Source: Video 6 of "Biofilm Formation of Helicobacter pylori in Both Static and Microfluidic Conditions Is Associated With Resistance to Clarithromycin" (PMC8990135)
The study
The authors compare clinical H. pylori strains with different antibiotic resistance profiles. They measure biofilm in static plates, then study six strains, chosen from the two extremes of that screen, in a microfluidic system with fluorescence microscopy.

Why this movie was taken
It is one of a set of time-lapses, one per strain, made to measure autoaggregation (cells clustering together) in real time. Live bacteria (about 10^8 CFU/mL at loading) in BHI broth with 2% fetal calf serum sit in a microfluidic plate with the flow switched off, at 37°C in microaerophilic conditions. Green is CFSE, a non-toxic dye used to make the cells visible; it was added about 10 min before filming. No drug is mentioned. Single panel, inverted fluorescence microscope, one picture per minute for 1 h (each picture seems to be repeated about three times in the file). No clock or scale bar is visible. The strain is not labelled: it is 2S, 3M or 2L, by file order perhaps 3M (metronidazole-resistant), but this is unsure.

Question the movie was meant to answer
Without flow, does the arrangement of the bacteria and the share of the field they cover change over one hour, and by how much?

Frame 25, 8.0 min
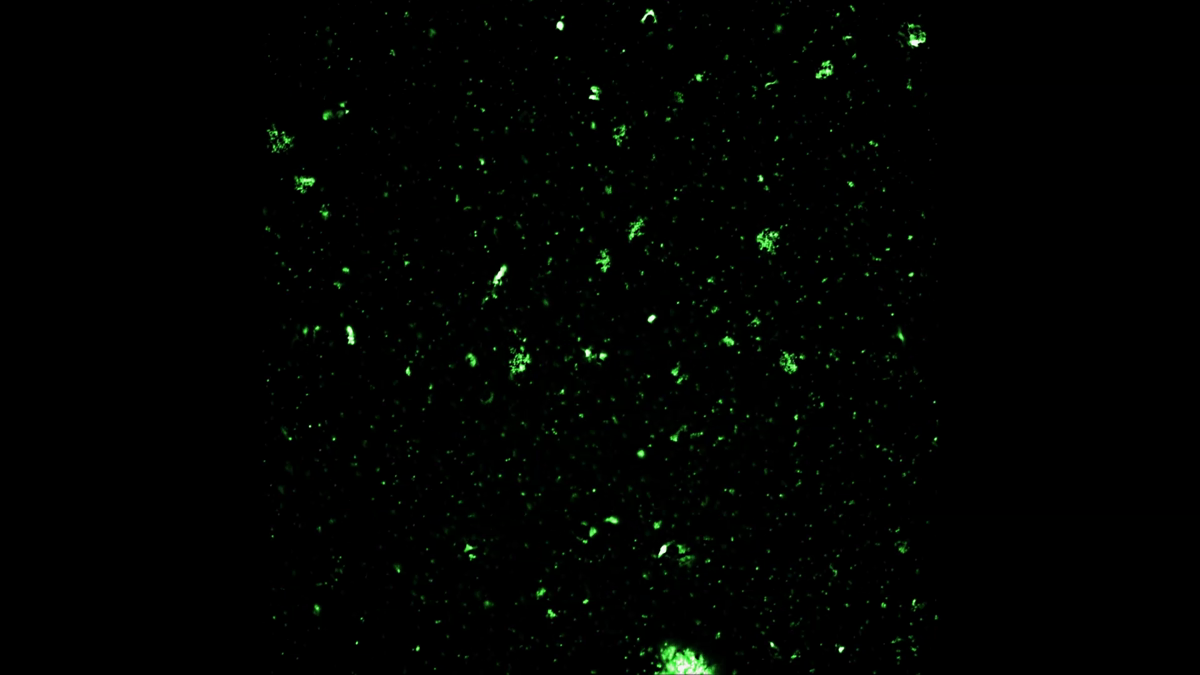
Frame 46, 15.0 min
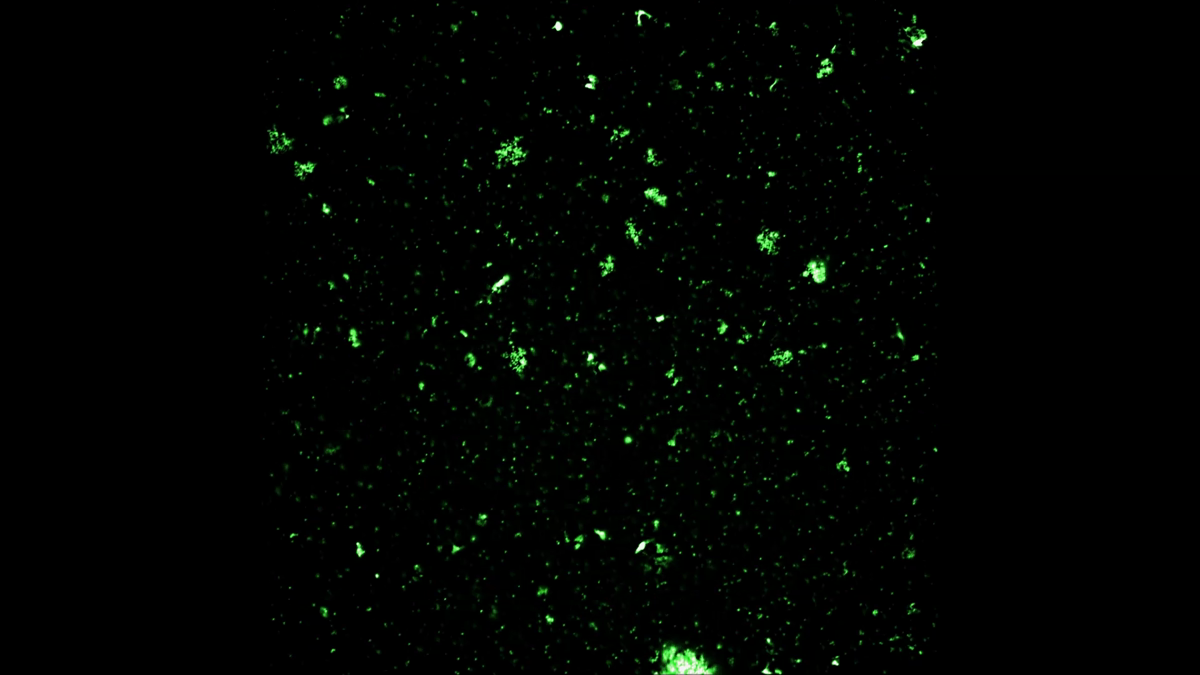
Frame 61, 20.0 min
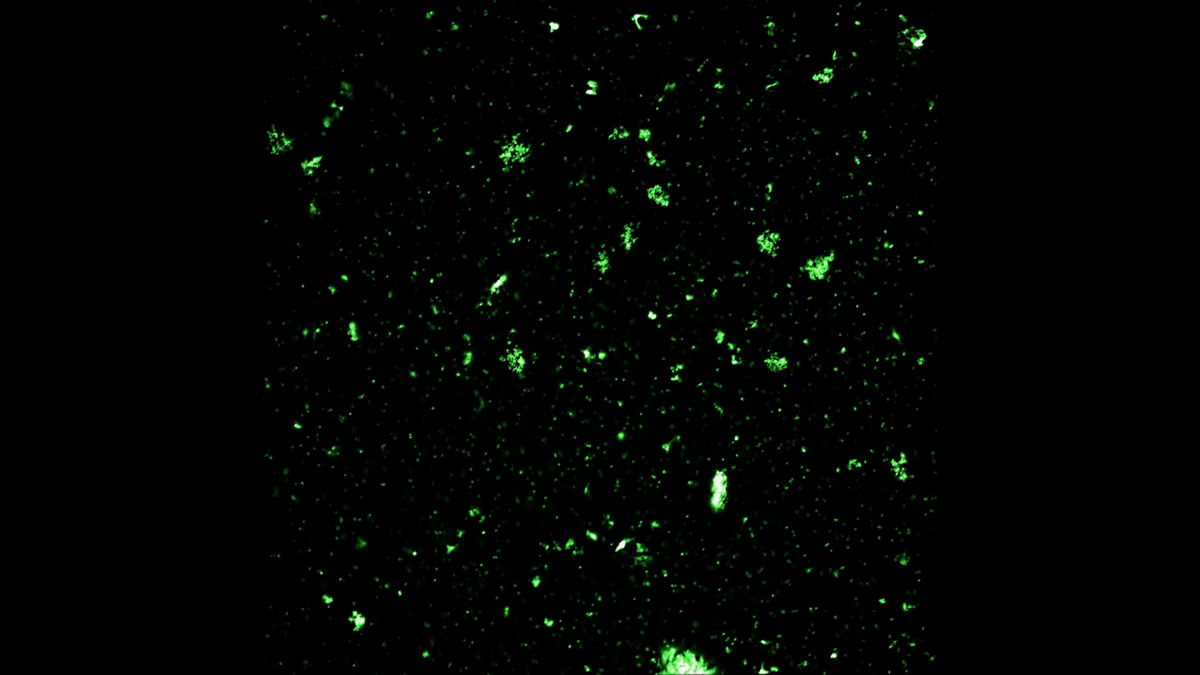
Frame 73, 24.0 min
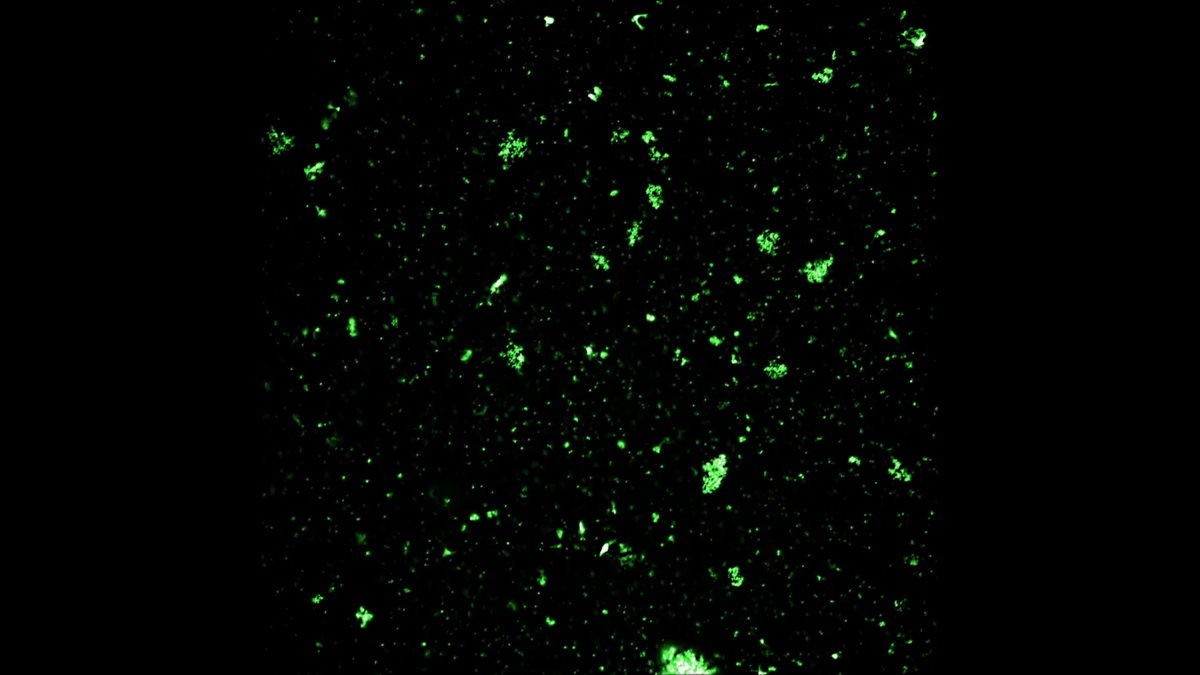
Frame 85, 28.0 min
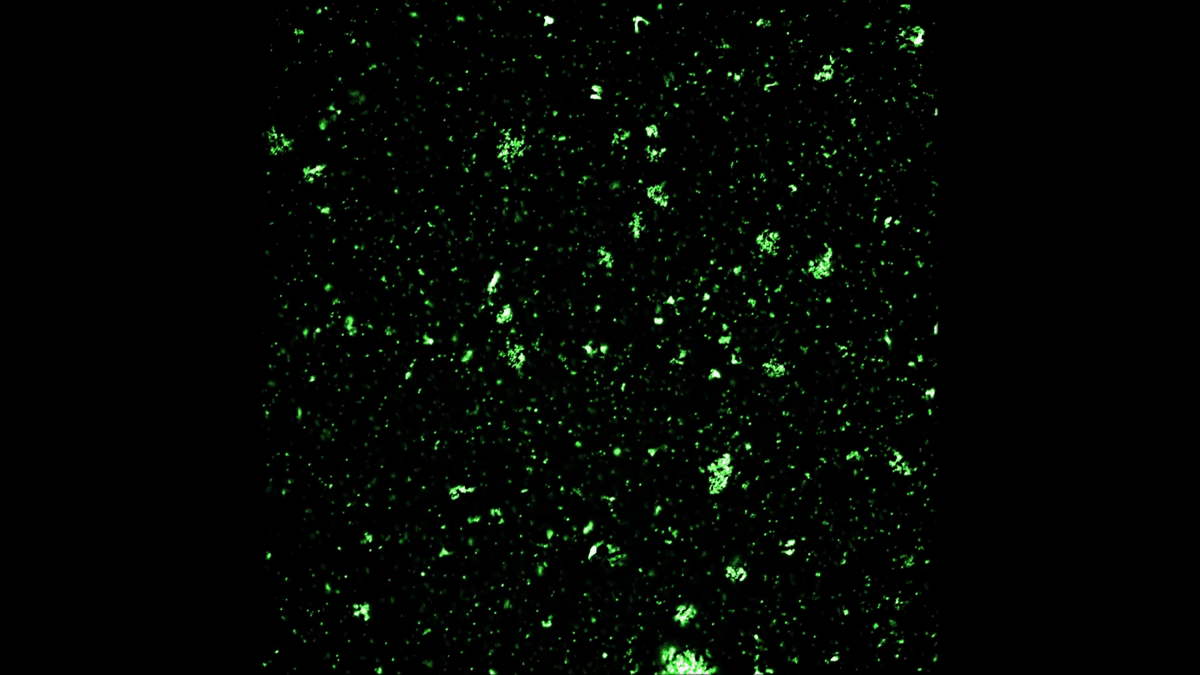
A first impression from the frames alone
Many aggregates behave like thin plates that land on edge and lie down, which suggests fragments of a cell sheet. Seen: several arrivals first show as a bright narrow bar or band, then open within a few minutes into a wider granular patch of separate points without visible shedding. One group goes from granular to band and back. Inference: these are sheets perhaps one or a few cells thick, seen edge-on and then face-on. Random collisions of free cells would more usually be expected to give irregular three-dimensional clumps. Flat plates could instead be pieces of a plate-grown lawn or earlier biofilm that survived resuspension. In that case much of the clustered area reports inoculum history rather than autoaggregation during the movie.

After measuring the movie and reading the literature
A few settling bacterial clusters widen like plates
A few ready-made clusters of the stomach bacterium H. pylori (2 of 19 cleanly measured) sink onto the glass as a bright bar and widen within about three minutes with almost no loss of light, as a flat flake tipping over or a soft clump settling would; thickness and origin were not measured.

Two tests that the sheet idea needs, thickness by z-stack and origin by two-colour mixing, cannot be done from these files. What follows is therefore about what the clusters do, not what they are made of.

H. pylori sit without flow and cover more of the field over an hour. The first reader saw many clusters arrive as bright bars and open into granular patches. The opening exists, but 'many' is too strong. Of 19 new large clusters, about five to seven open by eye and only two do so cleanly by measurement. The dense aggregate at 20 to 23 min widens 40% while its length grows 5% and its light changes 1%. Another (x 654) widens 26% with 7% light loss. Several clusters start as a blurred glow, so they sink in already formed.

The other named cases are weaker. The right-hand cluster opens by eye, but its measured width is too noisy. The 'granular to band and back' group is a second aggregate settling above an older one, and its early stage is partly out of focus. The curved band could not be measured cleanly. One more cluster lengthens instead of widening, and a narrow bar stays narrow for half an hour.

Flat flake or soft clump? In settled clusters light rises with area to the power 1.13, near simulated plates (1.09 to 1.14) and below simulated balls (1.34 to 1.46). But the exponent is equally low in Video_5 and Video_8, which show little or no clear tipping, and clumps that had flattened would pass too. The dense aggregate is bright for its area, so it is probably several cells thick. In Video_7 one large arrival first shows a sharp edge with the rest blurred to one side, then the rest comes into focus, which looks like tipping; its light is not conserved. The effect thus repeats in one of four movies. I put tipping of flattish aggregates at about one half for these few cases, and slumping at about 0.3.

The paper reports coverage only (Figure 5), and SEM of 1-h 2L aggregates as a loose monolayer with gaps (Figure 6). It does not report landing or tipping in the passages read. The nearest other work shows H. pylori aggregates present in freshly diluted broth and able to form from distinct cells, so a lawn origin is not needed.

What stands is modest: ready-made clusters are delivered to the glass and a few widen there, both counted as coverage.

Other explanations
1. A soft three-dimensional clump slumps or unfolds (about 0.3). For: light conserved; x 813 lengthens instead of widening; the dense aggregate looks thick; the pattern changes during opening (0.80 to 0.96). Against: widening almost only along one axis in two cases; the one-sided focus edge in Video_7.

2. Focus change alone (about 0.1 for the two clean cases; higher for the rest). For: arrivals start blurred; the second group and both Video_7 arrivals gain light on coming into focus. Against: flat summed light in the two clean cases.

3. Display change or merging of neighbours (about 0.05). It affects the second group and curved band; the two clean cases lie outside the brighter pictures.

4. Recruitment or growth (about 0.05). Against: summed light does not rise, and the change takes about three minutes.

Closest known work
Nearest: PMC13393416 (opened in passages). H. pylori G27 aggregates are present right after diluting an overnight broth culture; GFP and RFP strains form both single-colour and mixed aggregates; needle shear disperses them. Same: ready-made aggregates in an H. pylori inoculum. Differs: broth-grown, no landing or tipping in the passages read. It shows that a lawn origin is not needed.

PMC8990135 (source, opened): open monolayer-like 1-h aggregates of 2L in SEM; no landing.

PMC4807362 (opened in passages): preformed P. aeruginosa aggregates land on glass and seed biofilm; no tipping plates.

PMC13034079 (opened in passages): clumps can occur in resuspended agar colonies, and preparation changes aggregation; P. aeruginosa.

PMC11513322 (opened in passages): same group and coverage-style assay; the passages read do not raise this.

Left as new: only the time-resolved landing and widening of a few H. pylori clusters in this assay.

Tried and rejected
- Light conservation as a general rule: clean in 2 clusters (and in x 813, which does not widen); it fails or is unclear in the right-hand cluster, the second group and Video_7.
- Nearest-component tracking of the curved band and second group: areas merge with neighbours; only the second group could be split.
- Bar width as plate thickness: bars are too fat, blurred and saturated.
- Area exponent as proof of tipping: it is as low in movies without clear tipping.
- Automatic count of openers: confounded by focus and merging, so the 5 to 7 of 19 is by eye.
- Video_10 as thick-clump control: saturated. Simulated balls were used; the massive clump at the lower border is brighter per area (352), but touches the edge.

